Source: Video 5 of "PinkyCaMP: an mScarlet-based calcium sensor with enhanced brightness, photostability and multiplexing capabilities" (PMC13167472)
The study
The authors build PinkyCaMP from the red fluorescent protein mScarlet and test it in purified protein, cultured cells, brain slices and living mice, alone and together with green sensors or light-activated channels.

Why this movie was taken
It tests recording a red and a green calcium sensor at once. Dorsal hippocampal CA1 of an awake, head-fixed mouse is filmed by two-photon microscopy through a hippocampal window. By the caption, viruses deliver Syn-PinkyCaMP and CaMKII-GCaMP8s to the same neurons. In the paper's figures magenta is the red channel (PinkyCaMP) and cyan the green channel (GCaMP8s); both sensors brighten when calcium rises. Both are excited at 980 nm. One merged panel; the printed clock runs from 0 to about 315 s. Acquisition was at 30 frames per second, field about 340 µm wide; no scale bar. Unsure: caption and file order give Video 5, but the sparse cyan cells could also fit Video 4 (GCaMP8s only in GAD2-positive interneurons, PinkyCaMP under CaMKII).

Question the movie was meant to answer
How does the signal in each colour change over time, in which cells, and how do the two colours compare?

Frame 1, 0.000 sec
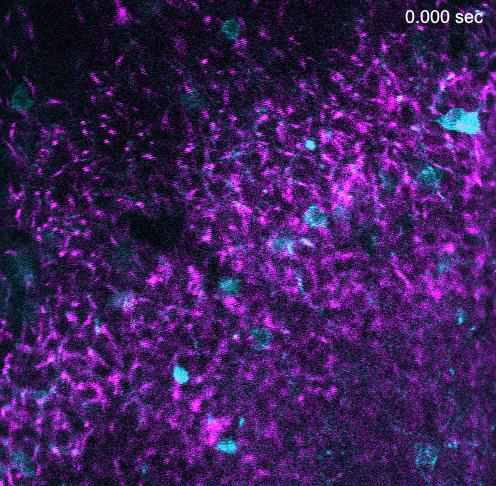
Dorsal CA1 is a layered circuit: pyramidal cells pack their bodies into a thin sheet and send dendrites into the layers above and below, where scattered interneurons regulate them. When a neuron fires, voltage-gated channels admit calcium, which pumps and buffers clear over hundreds of milliseconds; NMDA receptors can also admit it locally in dendrites. PinkyCaMP and GCaMP8s both brighten as they bind this calcium, so a cell carrying both should report each event twice, with differences reflecting sensor affinity, kinetics and expression.

At the start, the two sensors mark largely different structures. PinkyCaMP fills a dense neuropil of short process segments, probably dendrites and axons crossing the optical plane, around dark, soma-sized gaps. GCaMP8s picks out scattered cell bodies, several with dim centres, as expected if the sensor is kept out of the nucleus. One large, tapering soma is very bright, as are a few small compact bodies. Clear overlap is limited to a few spots and short processes. This sparse pattern could mean patchy viral expression or an interneuron-restricted sensor, and the lack of a packed cell layer suggests a dendritic layer.

One frame cannot separate high calcium from high expression; the bright soma may be active, or simply loaded with sensor. Only changes over time will tell.

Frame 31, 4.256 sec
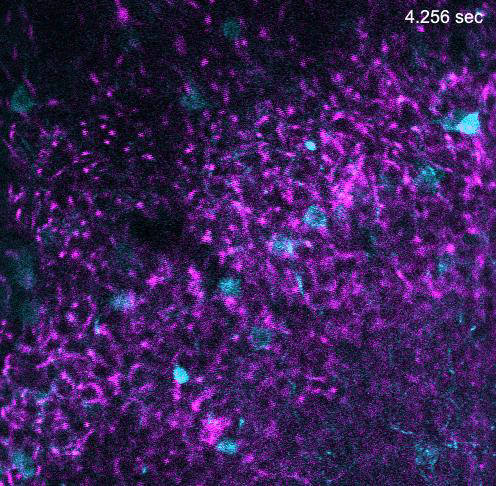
Scattered GCaMP8s neurons share a brief activation: across the field their somata climb together to nearly twice a quiet level by 1.6 s and fall most of the way back by 3.7 s. The lower-right neuron, the compact lower-centre body and the looping process by the tapering soma all follow this course, and the tapered side of that soma dims with them. Common excitatory or neuromodulatory drive is the likely cause, since neurons scattered across the field would not otherwise gain and lose calcium on the same schedule. The PinkyCaMP processes nearly keep their pattern, so a focal shift can explain little of it.

One PinkyCaMP neuron on the right, well below the tapering soma, fires what is probably a short burst. Its soma brightens within about half a second, peaks near 1 s, loses half the rise by about 3 s and settles to a low glow by 4.3 s. Fast rise and slower fall fit entry through voltage-gated channels, then pumping and buffering, slowed by the sensor's own unbinding. GCaMP8s shows no matching flash there, so this cell probably carries little of it. The large PinkyCaMP body at lower centre peaks at 1.6 s instead, together with the GCaMP8s cells.

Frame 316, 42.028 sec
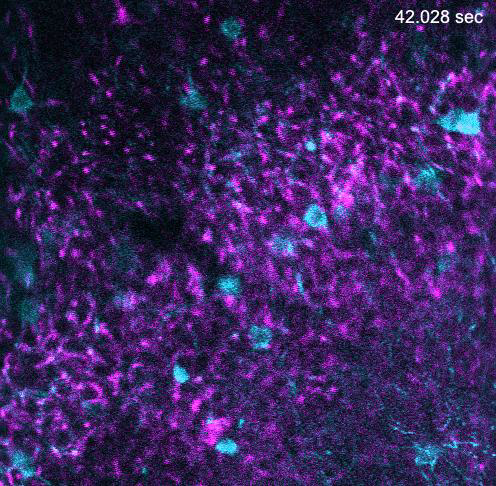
Nearly all visible GCaMP8s neurons become active together at the end of this interval. A first step appears at 39.9 s, and from 41.0 s their somata climb steadily to about twice the quiet level by 42.0 s, with dendrites lighting up around the lower-right neuron. PinkyCaMP processes keep their pattern and gain almost nothing, and the small compact GCaMP8s body does not brighten, so rising calcium explains this better than refocusing. Shared excitatory or neuromodulatory drive is the likely cause: in other work most CA1 parvalbumin and somatostatin interneurons raise their calcium with running speed (PMC10808551), though behaviour is not shown here. The synchrony leans toward an interneuron-restricted sensor without proving it. Before this the cells are not silent: small shared rises of roughly a second recur every few seconds.

PinkyCaMP neurons fire on their own schedule. The neuron on the right flashes again from 21.3 s. A different one, a ring-shaped soma below the middle of the right half, rises within a second to a peak at 26.1 s and clears by about 33 s, with smaller peaks on the way. Neither has a GCaMP8s counterpart, as expected if separate cells carry the two sensors.

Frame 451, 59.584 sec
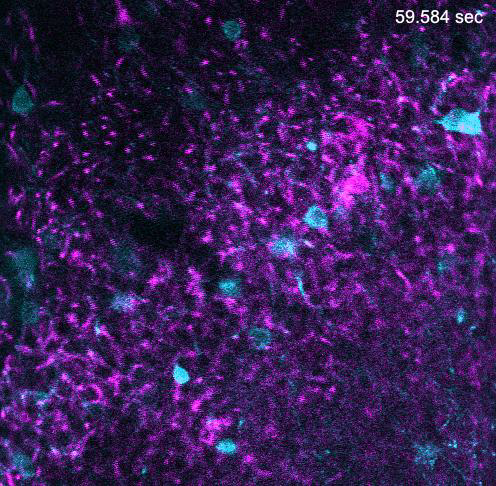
The GCaMP8s neurons hold their shared activation for almost the whole interval. Their calcium peaks near 43 to 45 s at about twice the quiet level, sags a little, and is still well raised at 59 s. Seventeen seconds is far too long for one burst, so drive must be sustained; plateau depolarisation could help, as in oriens-lacunosum moleculare interneurons in slices (PMC6861217), but nothing here reports voltage. Signal in the lower-right neuron's dendrites falls back by about 50 s while its soma stays near twice rest, perhaps because thin dendrites clear calcium faster or leave focus.

The tissue also moves. From about 45 s PinkyCaMP processes change pattern and the small compact GCaMP8s body dims, consistent with slight axial displacement. This follows the calcium rise by several seconds, so it cannot have produced it; movement of the mouse may accompany both.

A PinkyCaMP neuron near the middle of the right half fires as the interval ends, jumping from rest to a bright soma at 59.6 s. The curved neuropil patch above it begins rising at 58.0 s, ahead of the soma, so it may belong to a neighbour. A PinkyCaMP soma on the left is also raised near 45 to 49 s and again at 59 s.

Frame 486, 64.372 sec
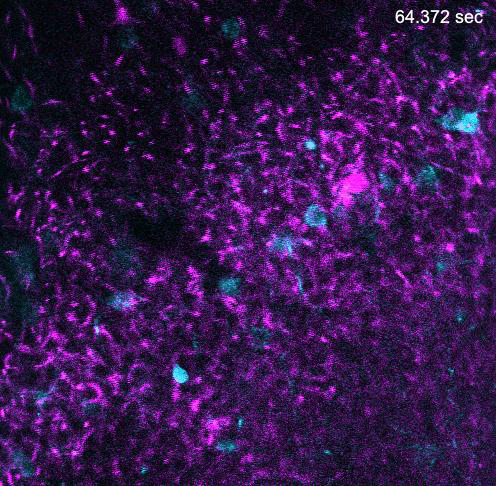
The shared GCaMP8s activation ends, about 20 s after it began. Calcium falls together in the ring-shaped soma, the lower-centre body, the lower-right neuron and the looping process, from well raised at 59.6 s to near rest by 61.7 s. One soma below the central ring cell is slower and still raised at 62.8 s. Such a joint drop fits drive being withdrawn, with pumps and buffers then clearing the calcium. PinkyCaMP processes return toward their earlier pattern over the same seconds, so the tissue probably settles back as well and sharpens the apparent decline.

The PinkyCaMP neuron near the middle of the right half starts its response just as the ensemble stops. Its soma stays near peak until about 64 s, whereas the cell on the right loses half its signal in about 2 s, so sensor unbinding alone is unlikely to explain it and continued firing is more likely. The curved patch above fades by 61.2 s, either a separate neighbour or thin dendrites that clear calcium faster. A small angular PinkyCaMP body at lower left flashes at 61.7 s and fades over about 2 s. GCaMP8s reports none of these. Release from inhibition could link the two changes, but one coincidence cannot show it.

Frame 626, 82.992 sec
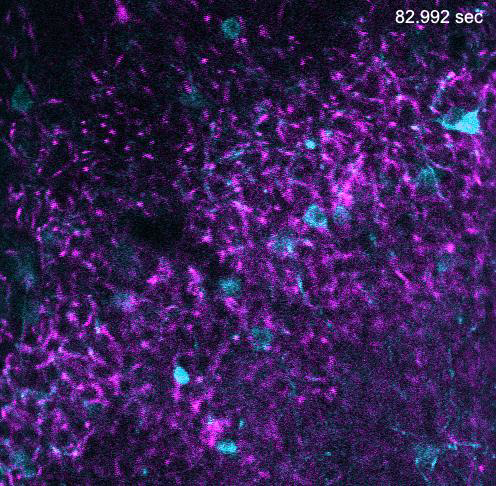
The active PinkyCaMP neuron near the middle of the right half clears its calcium slowly. Its soma falls steadily after about 64 s, has lost half its rise by about 68 s and reaches rest only near 78 s, so the whole elevation lasts close to 20 s. The fall is smooth, which fits firing that tapers off, or slow extrusion in a heavily loaded cell, rather than a single burst.

GCaMP8s neurons, quiet for most of the interval, then share a small rise that appears at 83.0 s. The lower-right soma, the lower-centre body and the looping process gain most, and several other somata rise more modestly, together reaching about 40% above rest, well short of the doubling seen in the 40 to 60 s activation. PinkyCaMP processes keep their pattern and the small soma beside the central ring cell stays in view, which favours calcium entry over refocusing. Weak common input could supply it; arousal or a small movement is possible, but neither is shown. The large lower-centre PinkyCaMP body brightens at the same moment, an exception among PinkyCaMP cells.

In the tapering structure the bright member and its looping process gain signal while the dim oval partner keeps its outline, favouring two abutting cells.

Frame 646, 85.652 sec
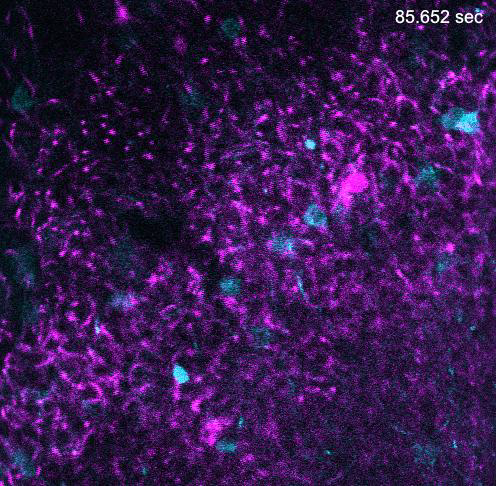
A PinkyCaMP neuron in the middle of the right half fires abruptly. Its soma rises out of the neuropil between 84.1 and 84.6 s and is still bright at 85.7 s, so calcium enters fast and is held for at least a second, probably by a burst or continued spiking. It lies at or beside the site active near 60 s, so this may be the same neuron. The process below its soma was already bright. GCaMP8s shows no matching flash in the soma.

The shared GCaMP8s activation meanwhile ends. The lower-right neuron and its dendrites fade from about 84 s, and by 85.7 s the top-centre soma, the lower-centre body and many fine processes are dimmer. PinkyCaMP processes keep their pattern and the compact body at lower left stays bright, which favours falling calcium over focal drift. The looping process by the tapering structure loses GCaMP8s signal while PinkyCaMP persists along it.

If the GCaMP8s cells are interneurons, weakening inhibition could have helped the PinkyCaMP neuron fire, but one coincidence cannot show that.

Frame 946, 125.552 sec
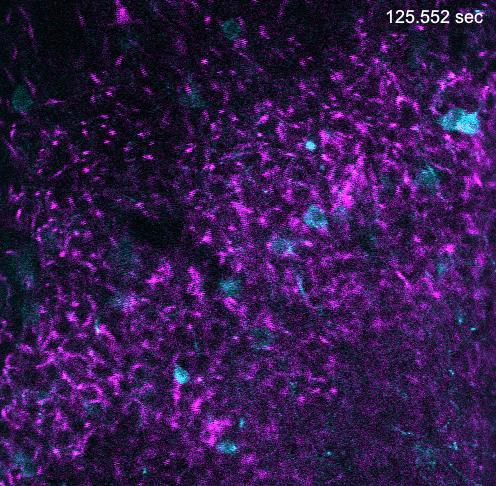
The PinkyCaMP neuron in the middle of the right half keeps its calcium raised for over 20 s by firing more than once. Its soma peaks near 88 s, sags to roughly half its rise by 93 to 99 s, jumps again at 100.5 s and then falls to rest by about 112 s. The second jump shows that renewed spiking, not only slow extrusion, prolongs the signal.

Other PinkyCaMP cells are active too. The triangular soma at the upper edge rises from 89 to 91.5 s, rises again at 98 s, and clears over about 10 s to its resting level near 114 s. The small angular body at lower left stays bright from about 87 to 99 s. The neuron on the right flashes at 113.8 to 116 s, at about the same time as a small site near the upper right. None has a clear GCaMP8s counterpart, so the overlap reflects either chance or input that the GCaMP8s cells do not share.

GCaMP8s neurons stay near rest apart from small shared rises of one to two seconds, such as those near 97 and 109 s, when the lower-right neuron and several somata brighten together by about a third. The bright member of the tapering pair shows a strip beneath its dim partner, probably its dendrite.

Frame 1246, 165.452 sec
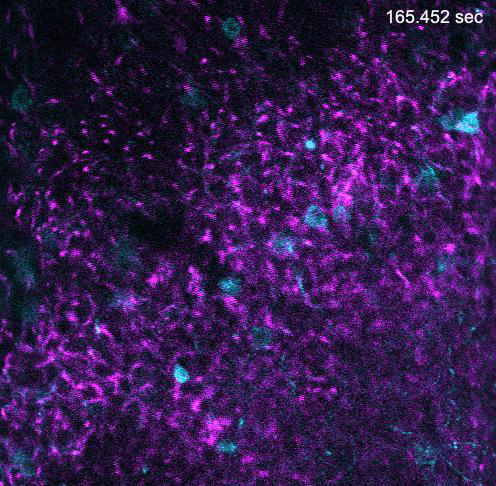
The GCaMP8s neurons stay close to rest and share only small, short rises. At 142.0, 145.8, 150.6 and 164.9 s, among others, the lower-right neuron, the lower-centre body, several other somata and the looping process brighten together by roughly a third and return within about a second. None approaches the doubling seen between 40 and 60 s. PinkyCaMP processes keep their pattern throughout, so these are probably brief calcium rises under weak common input, perhaps from small movements or moments of arousal, though none is shown. They recur at irregular gaps of a few seconds, and that at 164.9 s has largely faded by the interval's end.

The PinkyCaMP neuron on the right fires once more: its soma doubles in brightness between 141.5 and 142.0 s and loses half the rise in under 2 s, as calcium enters during a short burst and is then cleared. It coincides with one of the small GCaMP8s rises, but no GCaMP8s soma marks the spot, and other flashes of this cell have come without one.

The mid-right PinkyCaMP neuron is silent. The triangular cell at the upper edge remains faintly visible at the level it had before its activity near 90 s, so it has returned fully to rest.

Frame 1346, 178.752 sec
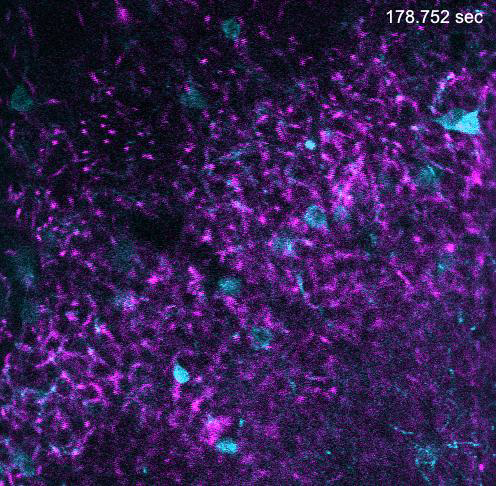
Shared drive to the GCaMP8s neurons begins to gather as the interval ends. Until about 175 s the cells are near rest apart from small one-second rises, such as that at 167.0 s. From 176 s these rises come closer together: at 176.6, 177.7 and 178.8 s the lower-right soma, the round soma in the lower half and many others brighten by roughly a third to a half, dropping back partly in between. Such pulses fit common input that is strengthening but not yet sustained. Because PinkyCaMP processes keep their pattern exactly, the tissue is still in place and calcium, not refocusing, explains the rises. In the loop, GCaMP8s rises while PinkyCaMP does not, which fits separate, intermingled neurites.

The large lower-centre PinkyCaMP body brightens with them from 176.6 s. It sits beside a GCaMP8s soma and behaves more like the ensemble than other PinkyCaMP cells do.

A PinkyCaMP soma below the middle of the right half, the ring-shaped cell active at 26 s, fires weakly at 170.2 s and fades within about 2 s, while the GCaMP8s cells are quiet. This is probably only a few spikes.

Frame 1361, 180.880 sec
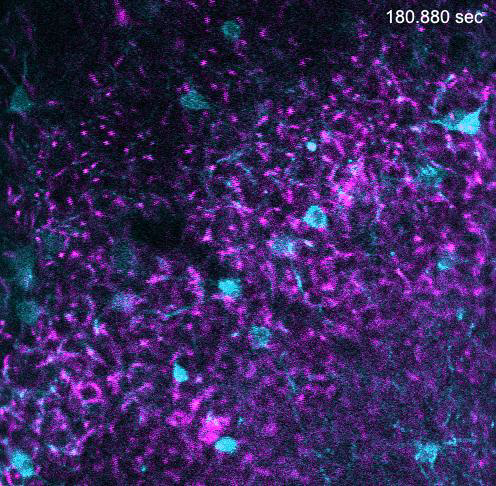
A large shared activation of the GCaMP8s neurons reaches full strength, the third such doubling after those near 1.6 s and from 40 to 60 s. The cells do not rise at the same speed. The lower-centre body, the lower-right neuron and the round soma in the lower half have already doubled by 179.3 s, whereas the central ring-shaped soma and the soma below the tapering structure climb gradually and are still rising at 180.9 s. The lower-left corner soma lies between. One common drive acting on cells with different excitability, buffering or firing rate could produce this spread.

PinkyCaMP shows some matching activity. The lower-centre body is bright from 179.3 s, and a soma-sized patch beside it, dark before, appears by 179.8 to 180.3 s and probably fires alongside the ensemble. A ring at lower left, faintly visible before, also strengthens.

The tissue moves as well: PinkyCaMP processes change pattern from 179.3 s and the small GCaMP8s soma beside the central ring cell drops out. The GCaMP8s cells had begun to rise by then, so axial motion does not create the activation but may sharpen some of it and reveal the ring. The boundary within the tapering pair stays sharp, favouring two cells.

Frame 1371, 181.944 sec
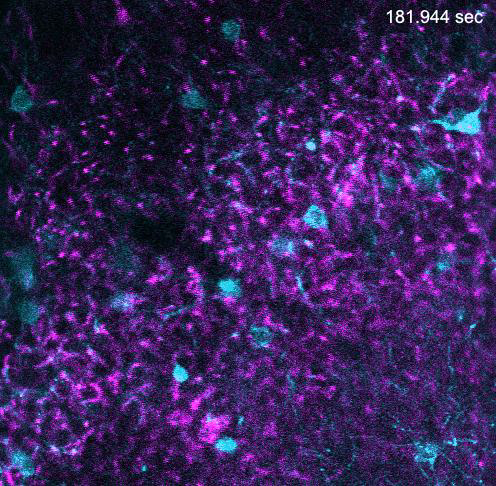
The large shared GCaMP8s activation stops building, and its cells begin to diverge. The central ring-shaped soma stays bright, while the lower-left corner soma dims by 181.9 s. Around the lower-right neuron, more thin, beaded processes come into view although its soma does not brighten. Calcium may be rising in its dendrites through continuing synaptic input or back-propagating spikes; varicose, sparsely spined dendrites are common in hippocampal interneurons, so the form fits that identity without proving it.

Part of this probably reflects an axial shift, which is greatest in these seconds: the round soma in the lower half now shows a ring with a dim centre, the upper tapered neuron weakens for a moment, and a faint soma emerges beside the right-hand GCaMP8s cell. The lower-left PinkyCaMP ring becomes less complete within about a second, so its brightening is weak evidence for firing. The larger lower-centre PinkyCaMP body and the patch beside it stay bright, consistent with sustained calcium in both.

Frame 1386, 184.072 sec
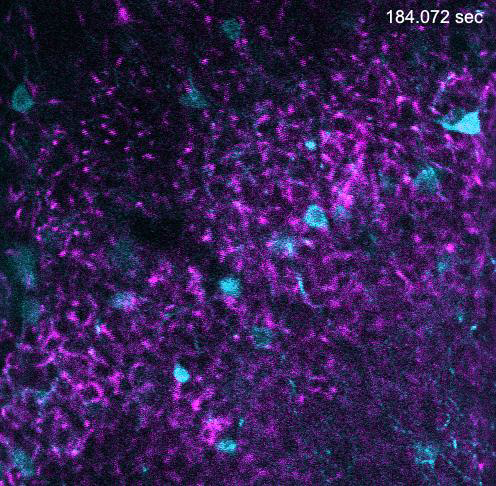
The large shared activation of the GCaMP8s neurons winds down, about 7 s after its first clear rises. The ensemble is still near twice its quiet level at 183.0 s and drops clearly by 184.1 s: the lower-right soma, the round soma in the lower half, the lower-centre body and the looping process all dim. The central ring-shaped soma and the soma below the tapering structure, which rose late, are brightest at about 183 s and fall less. The slow cells thus both rise and fall after their peers. Common drive is probably waning while pumps clear calcium at different rates in each cell.

The tissue settles first. By 183.0 s PinkyCaMP processes are close to their earlier pattern and the small GCaMP8s soma beside the central ring cell is visible again, while the ensemble is still fully active. The later dimming therefore reports falling calcium rather than the return of the focal plane.

The large lower-centre PinkyCaMP body dims gradually over the same 2 s, and the patch beside it sinks into the neuropil. Both probably stop firing along with the ensemble, as if they share its drive.

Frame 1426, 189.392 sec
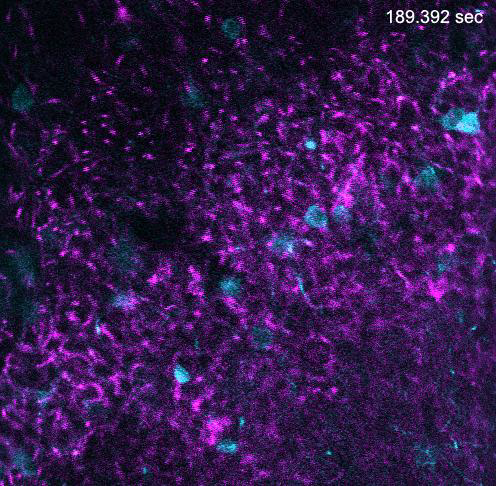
A PinkyCaMP neuron on the right, well below the tapering pair, fires abruptly as the interval ends. Its soma is at rest at 188.3 s and nearly twice as bright at 188.9 s, a rise quick enough for calcium entry through voltage-gated channels during a burst, and it is already fading by 189.4 s. It lies at the site active in the first seconds and at 21 and 142 s, so the same neuron is probably firing again. GCaMP8s again shows no matching flash, as expected if this cell carries little of it.

The GCaMP8s ensemble returns to rest. The central ring-shaped soma, which had outlasted its peers, loses most of its rise between 185 and 187.3 s, and the lower-right neuron sinks with it, fitting waning drive and staggered calcium clearance. PinkyCaMP processes keep their pattern throughout, so this is a real fall in calcium. A small shared rise then appears at 187.8 to 188.9 s, like those between the large activations.

The lower-centre PinkyCaMP body follows the same course: it falls to its resting level by about 187 s and brightens again from 187.8 s with the small rise. This repeated agreement suggests that it shares the ensemble's input.

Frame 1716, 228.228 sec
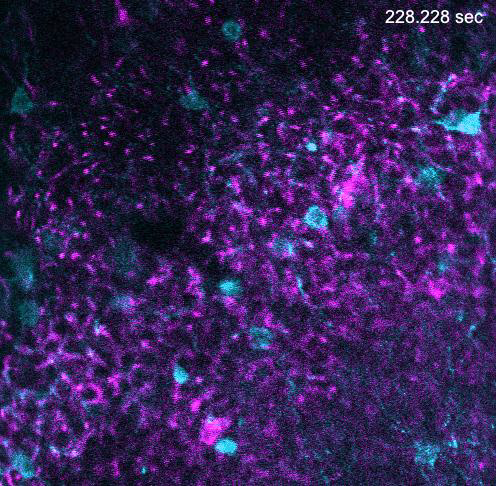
A fourth large shared GCaMP8s activation develops at the end of the interval. Its cells rise from 226.6 s, and by 228.2 s the central ring-shaped soma, lower-centre body, lower-right neuron, looping process and many fine neurites are far brighter. The focal plane holds until about 227.7 s and only then shifts, so calcium rises first and tissue movement follows by about a second, as in the earlier large activations. This order fits a brain state such as arousal or the start of locomotion; brain motion is tightly linked to locomotion onset in other awake-mouse recordings (PMC5327464), but behaviour is not shown here. Before it, GCaMP8s neurons share only small one-second rises.

The PinkyCaMP neuron in the middle of the right half fires again while the ensemble is quiet: a small rise at 219.2 s, then a jump to full brightness at 220.8 s that loses half its height in about 5 s. The neuron on the right flashes near 196, 218 and 228 s, and a small PinkyCaMP site in the lower half flashes for under 2 s at 226.1 s. GCaMP8s matches none of these. The lower-centre PinkyCaMP body is the exception, brightening with the ensemble at 228.2 s.

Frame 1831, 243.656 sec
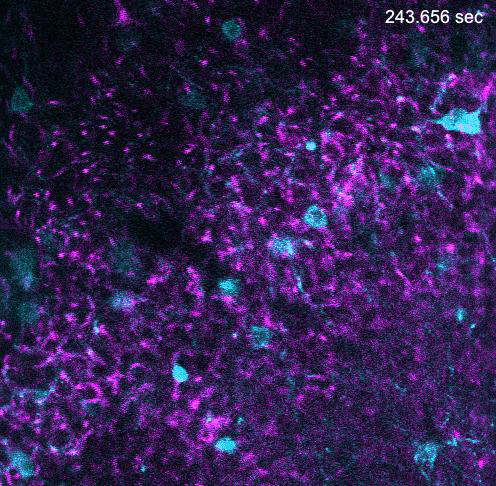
The GCaMP8s neurons stay in their fourth large activation for the whole interval, with calcium near twice the quiet level for most of it and still well raised at 243.7 s. Individual cells differ. The central ring-shaped soma fills in until its dim centre nearly disappears, then it and the right-hand soma below the tapering structure fall back after about 234 s. The soma beside the ring cell instead climbs slowly and peaks near 240 s, and the lower-centre body stays at its display maximum. Beaded dendrites around the lower-right neuron fade by about 240 s while its soma remains bright. Sustained common drive, filtered by each cell's own firing and clearance, would give this mixture; the focal plane is displaced throughout and adds to it.

Several PinkyCaMP neurons fire during it. One on the left peaks at 233.5 s and fades over about 5 s. The ring-shaped soma below the mid-right cell, a separate neuron about 30 µm away, fires at 235.1 s. A soma-sized patch beside the lower-centre body is brightest at 236.7 s, when that body brightens again too. Firing therefore does not require the GCaMP8s cells to be quiet. The mid-right soma clears to rest by about 232 s.

In the tapering structure the dim oval partner brightens but keeps its outline.

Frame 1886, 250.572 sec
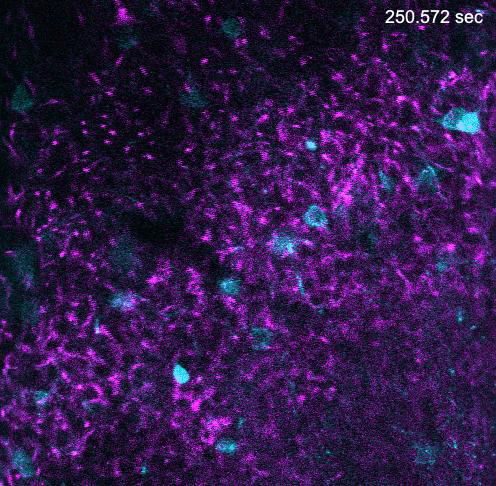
The fourth large GCaMP8s activation ends after about 23 s, as calcium falls unevenly across its cells. The central ring-shaped soma dims after about 247 s, but most of the ensemble holds until 248.4 s and then drops together to rest by 251 s: the lower-right and lower-centre somata, the looping process and the round soma in the lower half all fade. The soma beside the ring cell is slowest and is still raised at 250.6 s. Withdrawal of drive plus extrusion fits a joint fall with staggered tails. PinkyCaMP processes return to their earlier pattern over the same 2 s, so the tissue settles back as drive ends, perhaps as the mouse becomes still, and part of the step may be refocusing. In the tapering structure the lower, pointed part of the bright member fades while the dim oval keeps its outline, which fits two cells at slightly different depths.

PinkyCaMP cells still fire separately. A patch beside the lower-centre body brightens at 244.7 s, another beside the small compact GCaMP8s body from 245.3 s and fades by about 249.5 s, and a small site below the looping process flashes at 247.9 s. All fit brief bursts, without matching GCaMP8s flashes.

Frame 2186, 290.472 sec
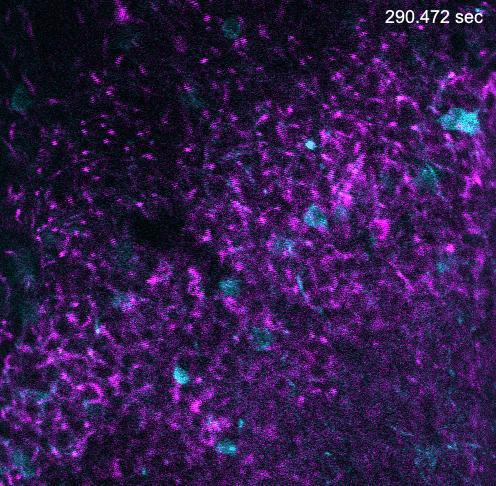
The GCaMP8s ensemble stays quiet for 40 s, consistent with common drive being withdrawn. The soma below the central ring cell, last to clear, is near rest by 257.5 s, and the others hold their resting level. Small shared rises are rarer than before; one at 283.0 s lifts the lower-right neuron and lower-centre body for about a second. PinkyCaMP processes change little, so the tissue is also stable.

A PinkyCaMP neuron below the middle of the right half fires strongly near the end. Its soma is at rest at 284.6 s, near full brightness by 285.7 s, and stays high with several peaks until it begins to fall at 290.5 s. The repeated peaks point to continued spiking for about 5 s, and its dim centre is consistent with nuclear exclusion. It lies about 30 µm from the neuron that held calcium near 60, 85 and 221 s, which stays dark here, so it is a separate cell: the ring-shaped soma that fired at 26 and 235 s. GCaMP8s shows no match, and the faint GCaMP8s cell beside it does not brighten, so that pair are separate neurons too. This cell has fired both in quiet periods and during a large activation, so release from inhibition is not needed to explain it.

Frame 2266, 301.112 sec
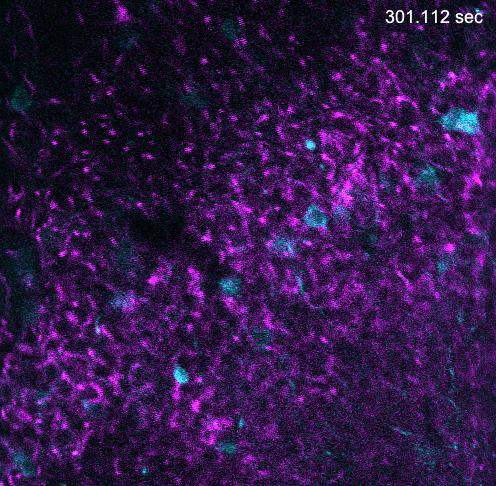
The GCaMP8s neurons share a modest rise at 291.0 s and a second at 295.3 s. The lower-right neuron and lower-centre body gain most and nearly all other somata brighten somewhat, together by about 40 to 45% above rest, which is half or less of the gain in the large activations; all are back near rest by 301.1 s. PinkyCaMP processes keep their pattern, so this is probably brief calcium entry under weak common drive that did not become sustained. In the looping process GCaMP8s rises and falls with the ensemble while PinkyCaMP persists, as expected for separate neurites.

The PinkyCaMP ring-shaped soma below the mid-right site clears its calcium within about 2 s, finishing the response that began near 285 s. As it fades, another fires on the right, at the site active at 0, 21, 142 and 189 s: its angular soma rises from 291.0 s, peaks at 292.6 s and returns to rest by about 297 s. It starts together with the first GCaMP8s rise, although no GCaMP8s soma matches it in place. The lower-centre PinkyCaMP body brightens at 294.2 s, between the two shared rises, and remains raised through the second.

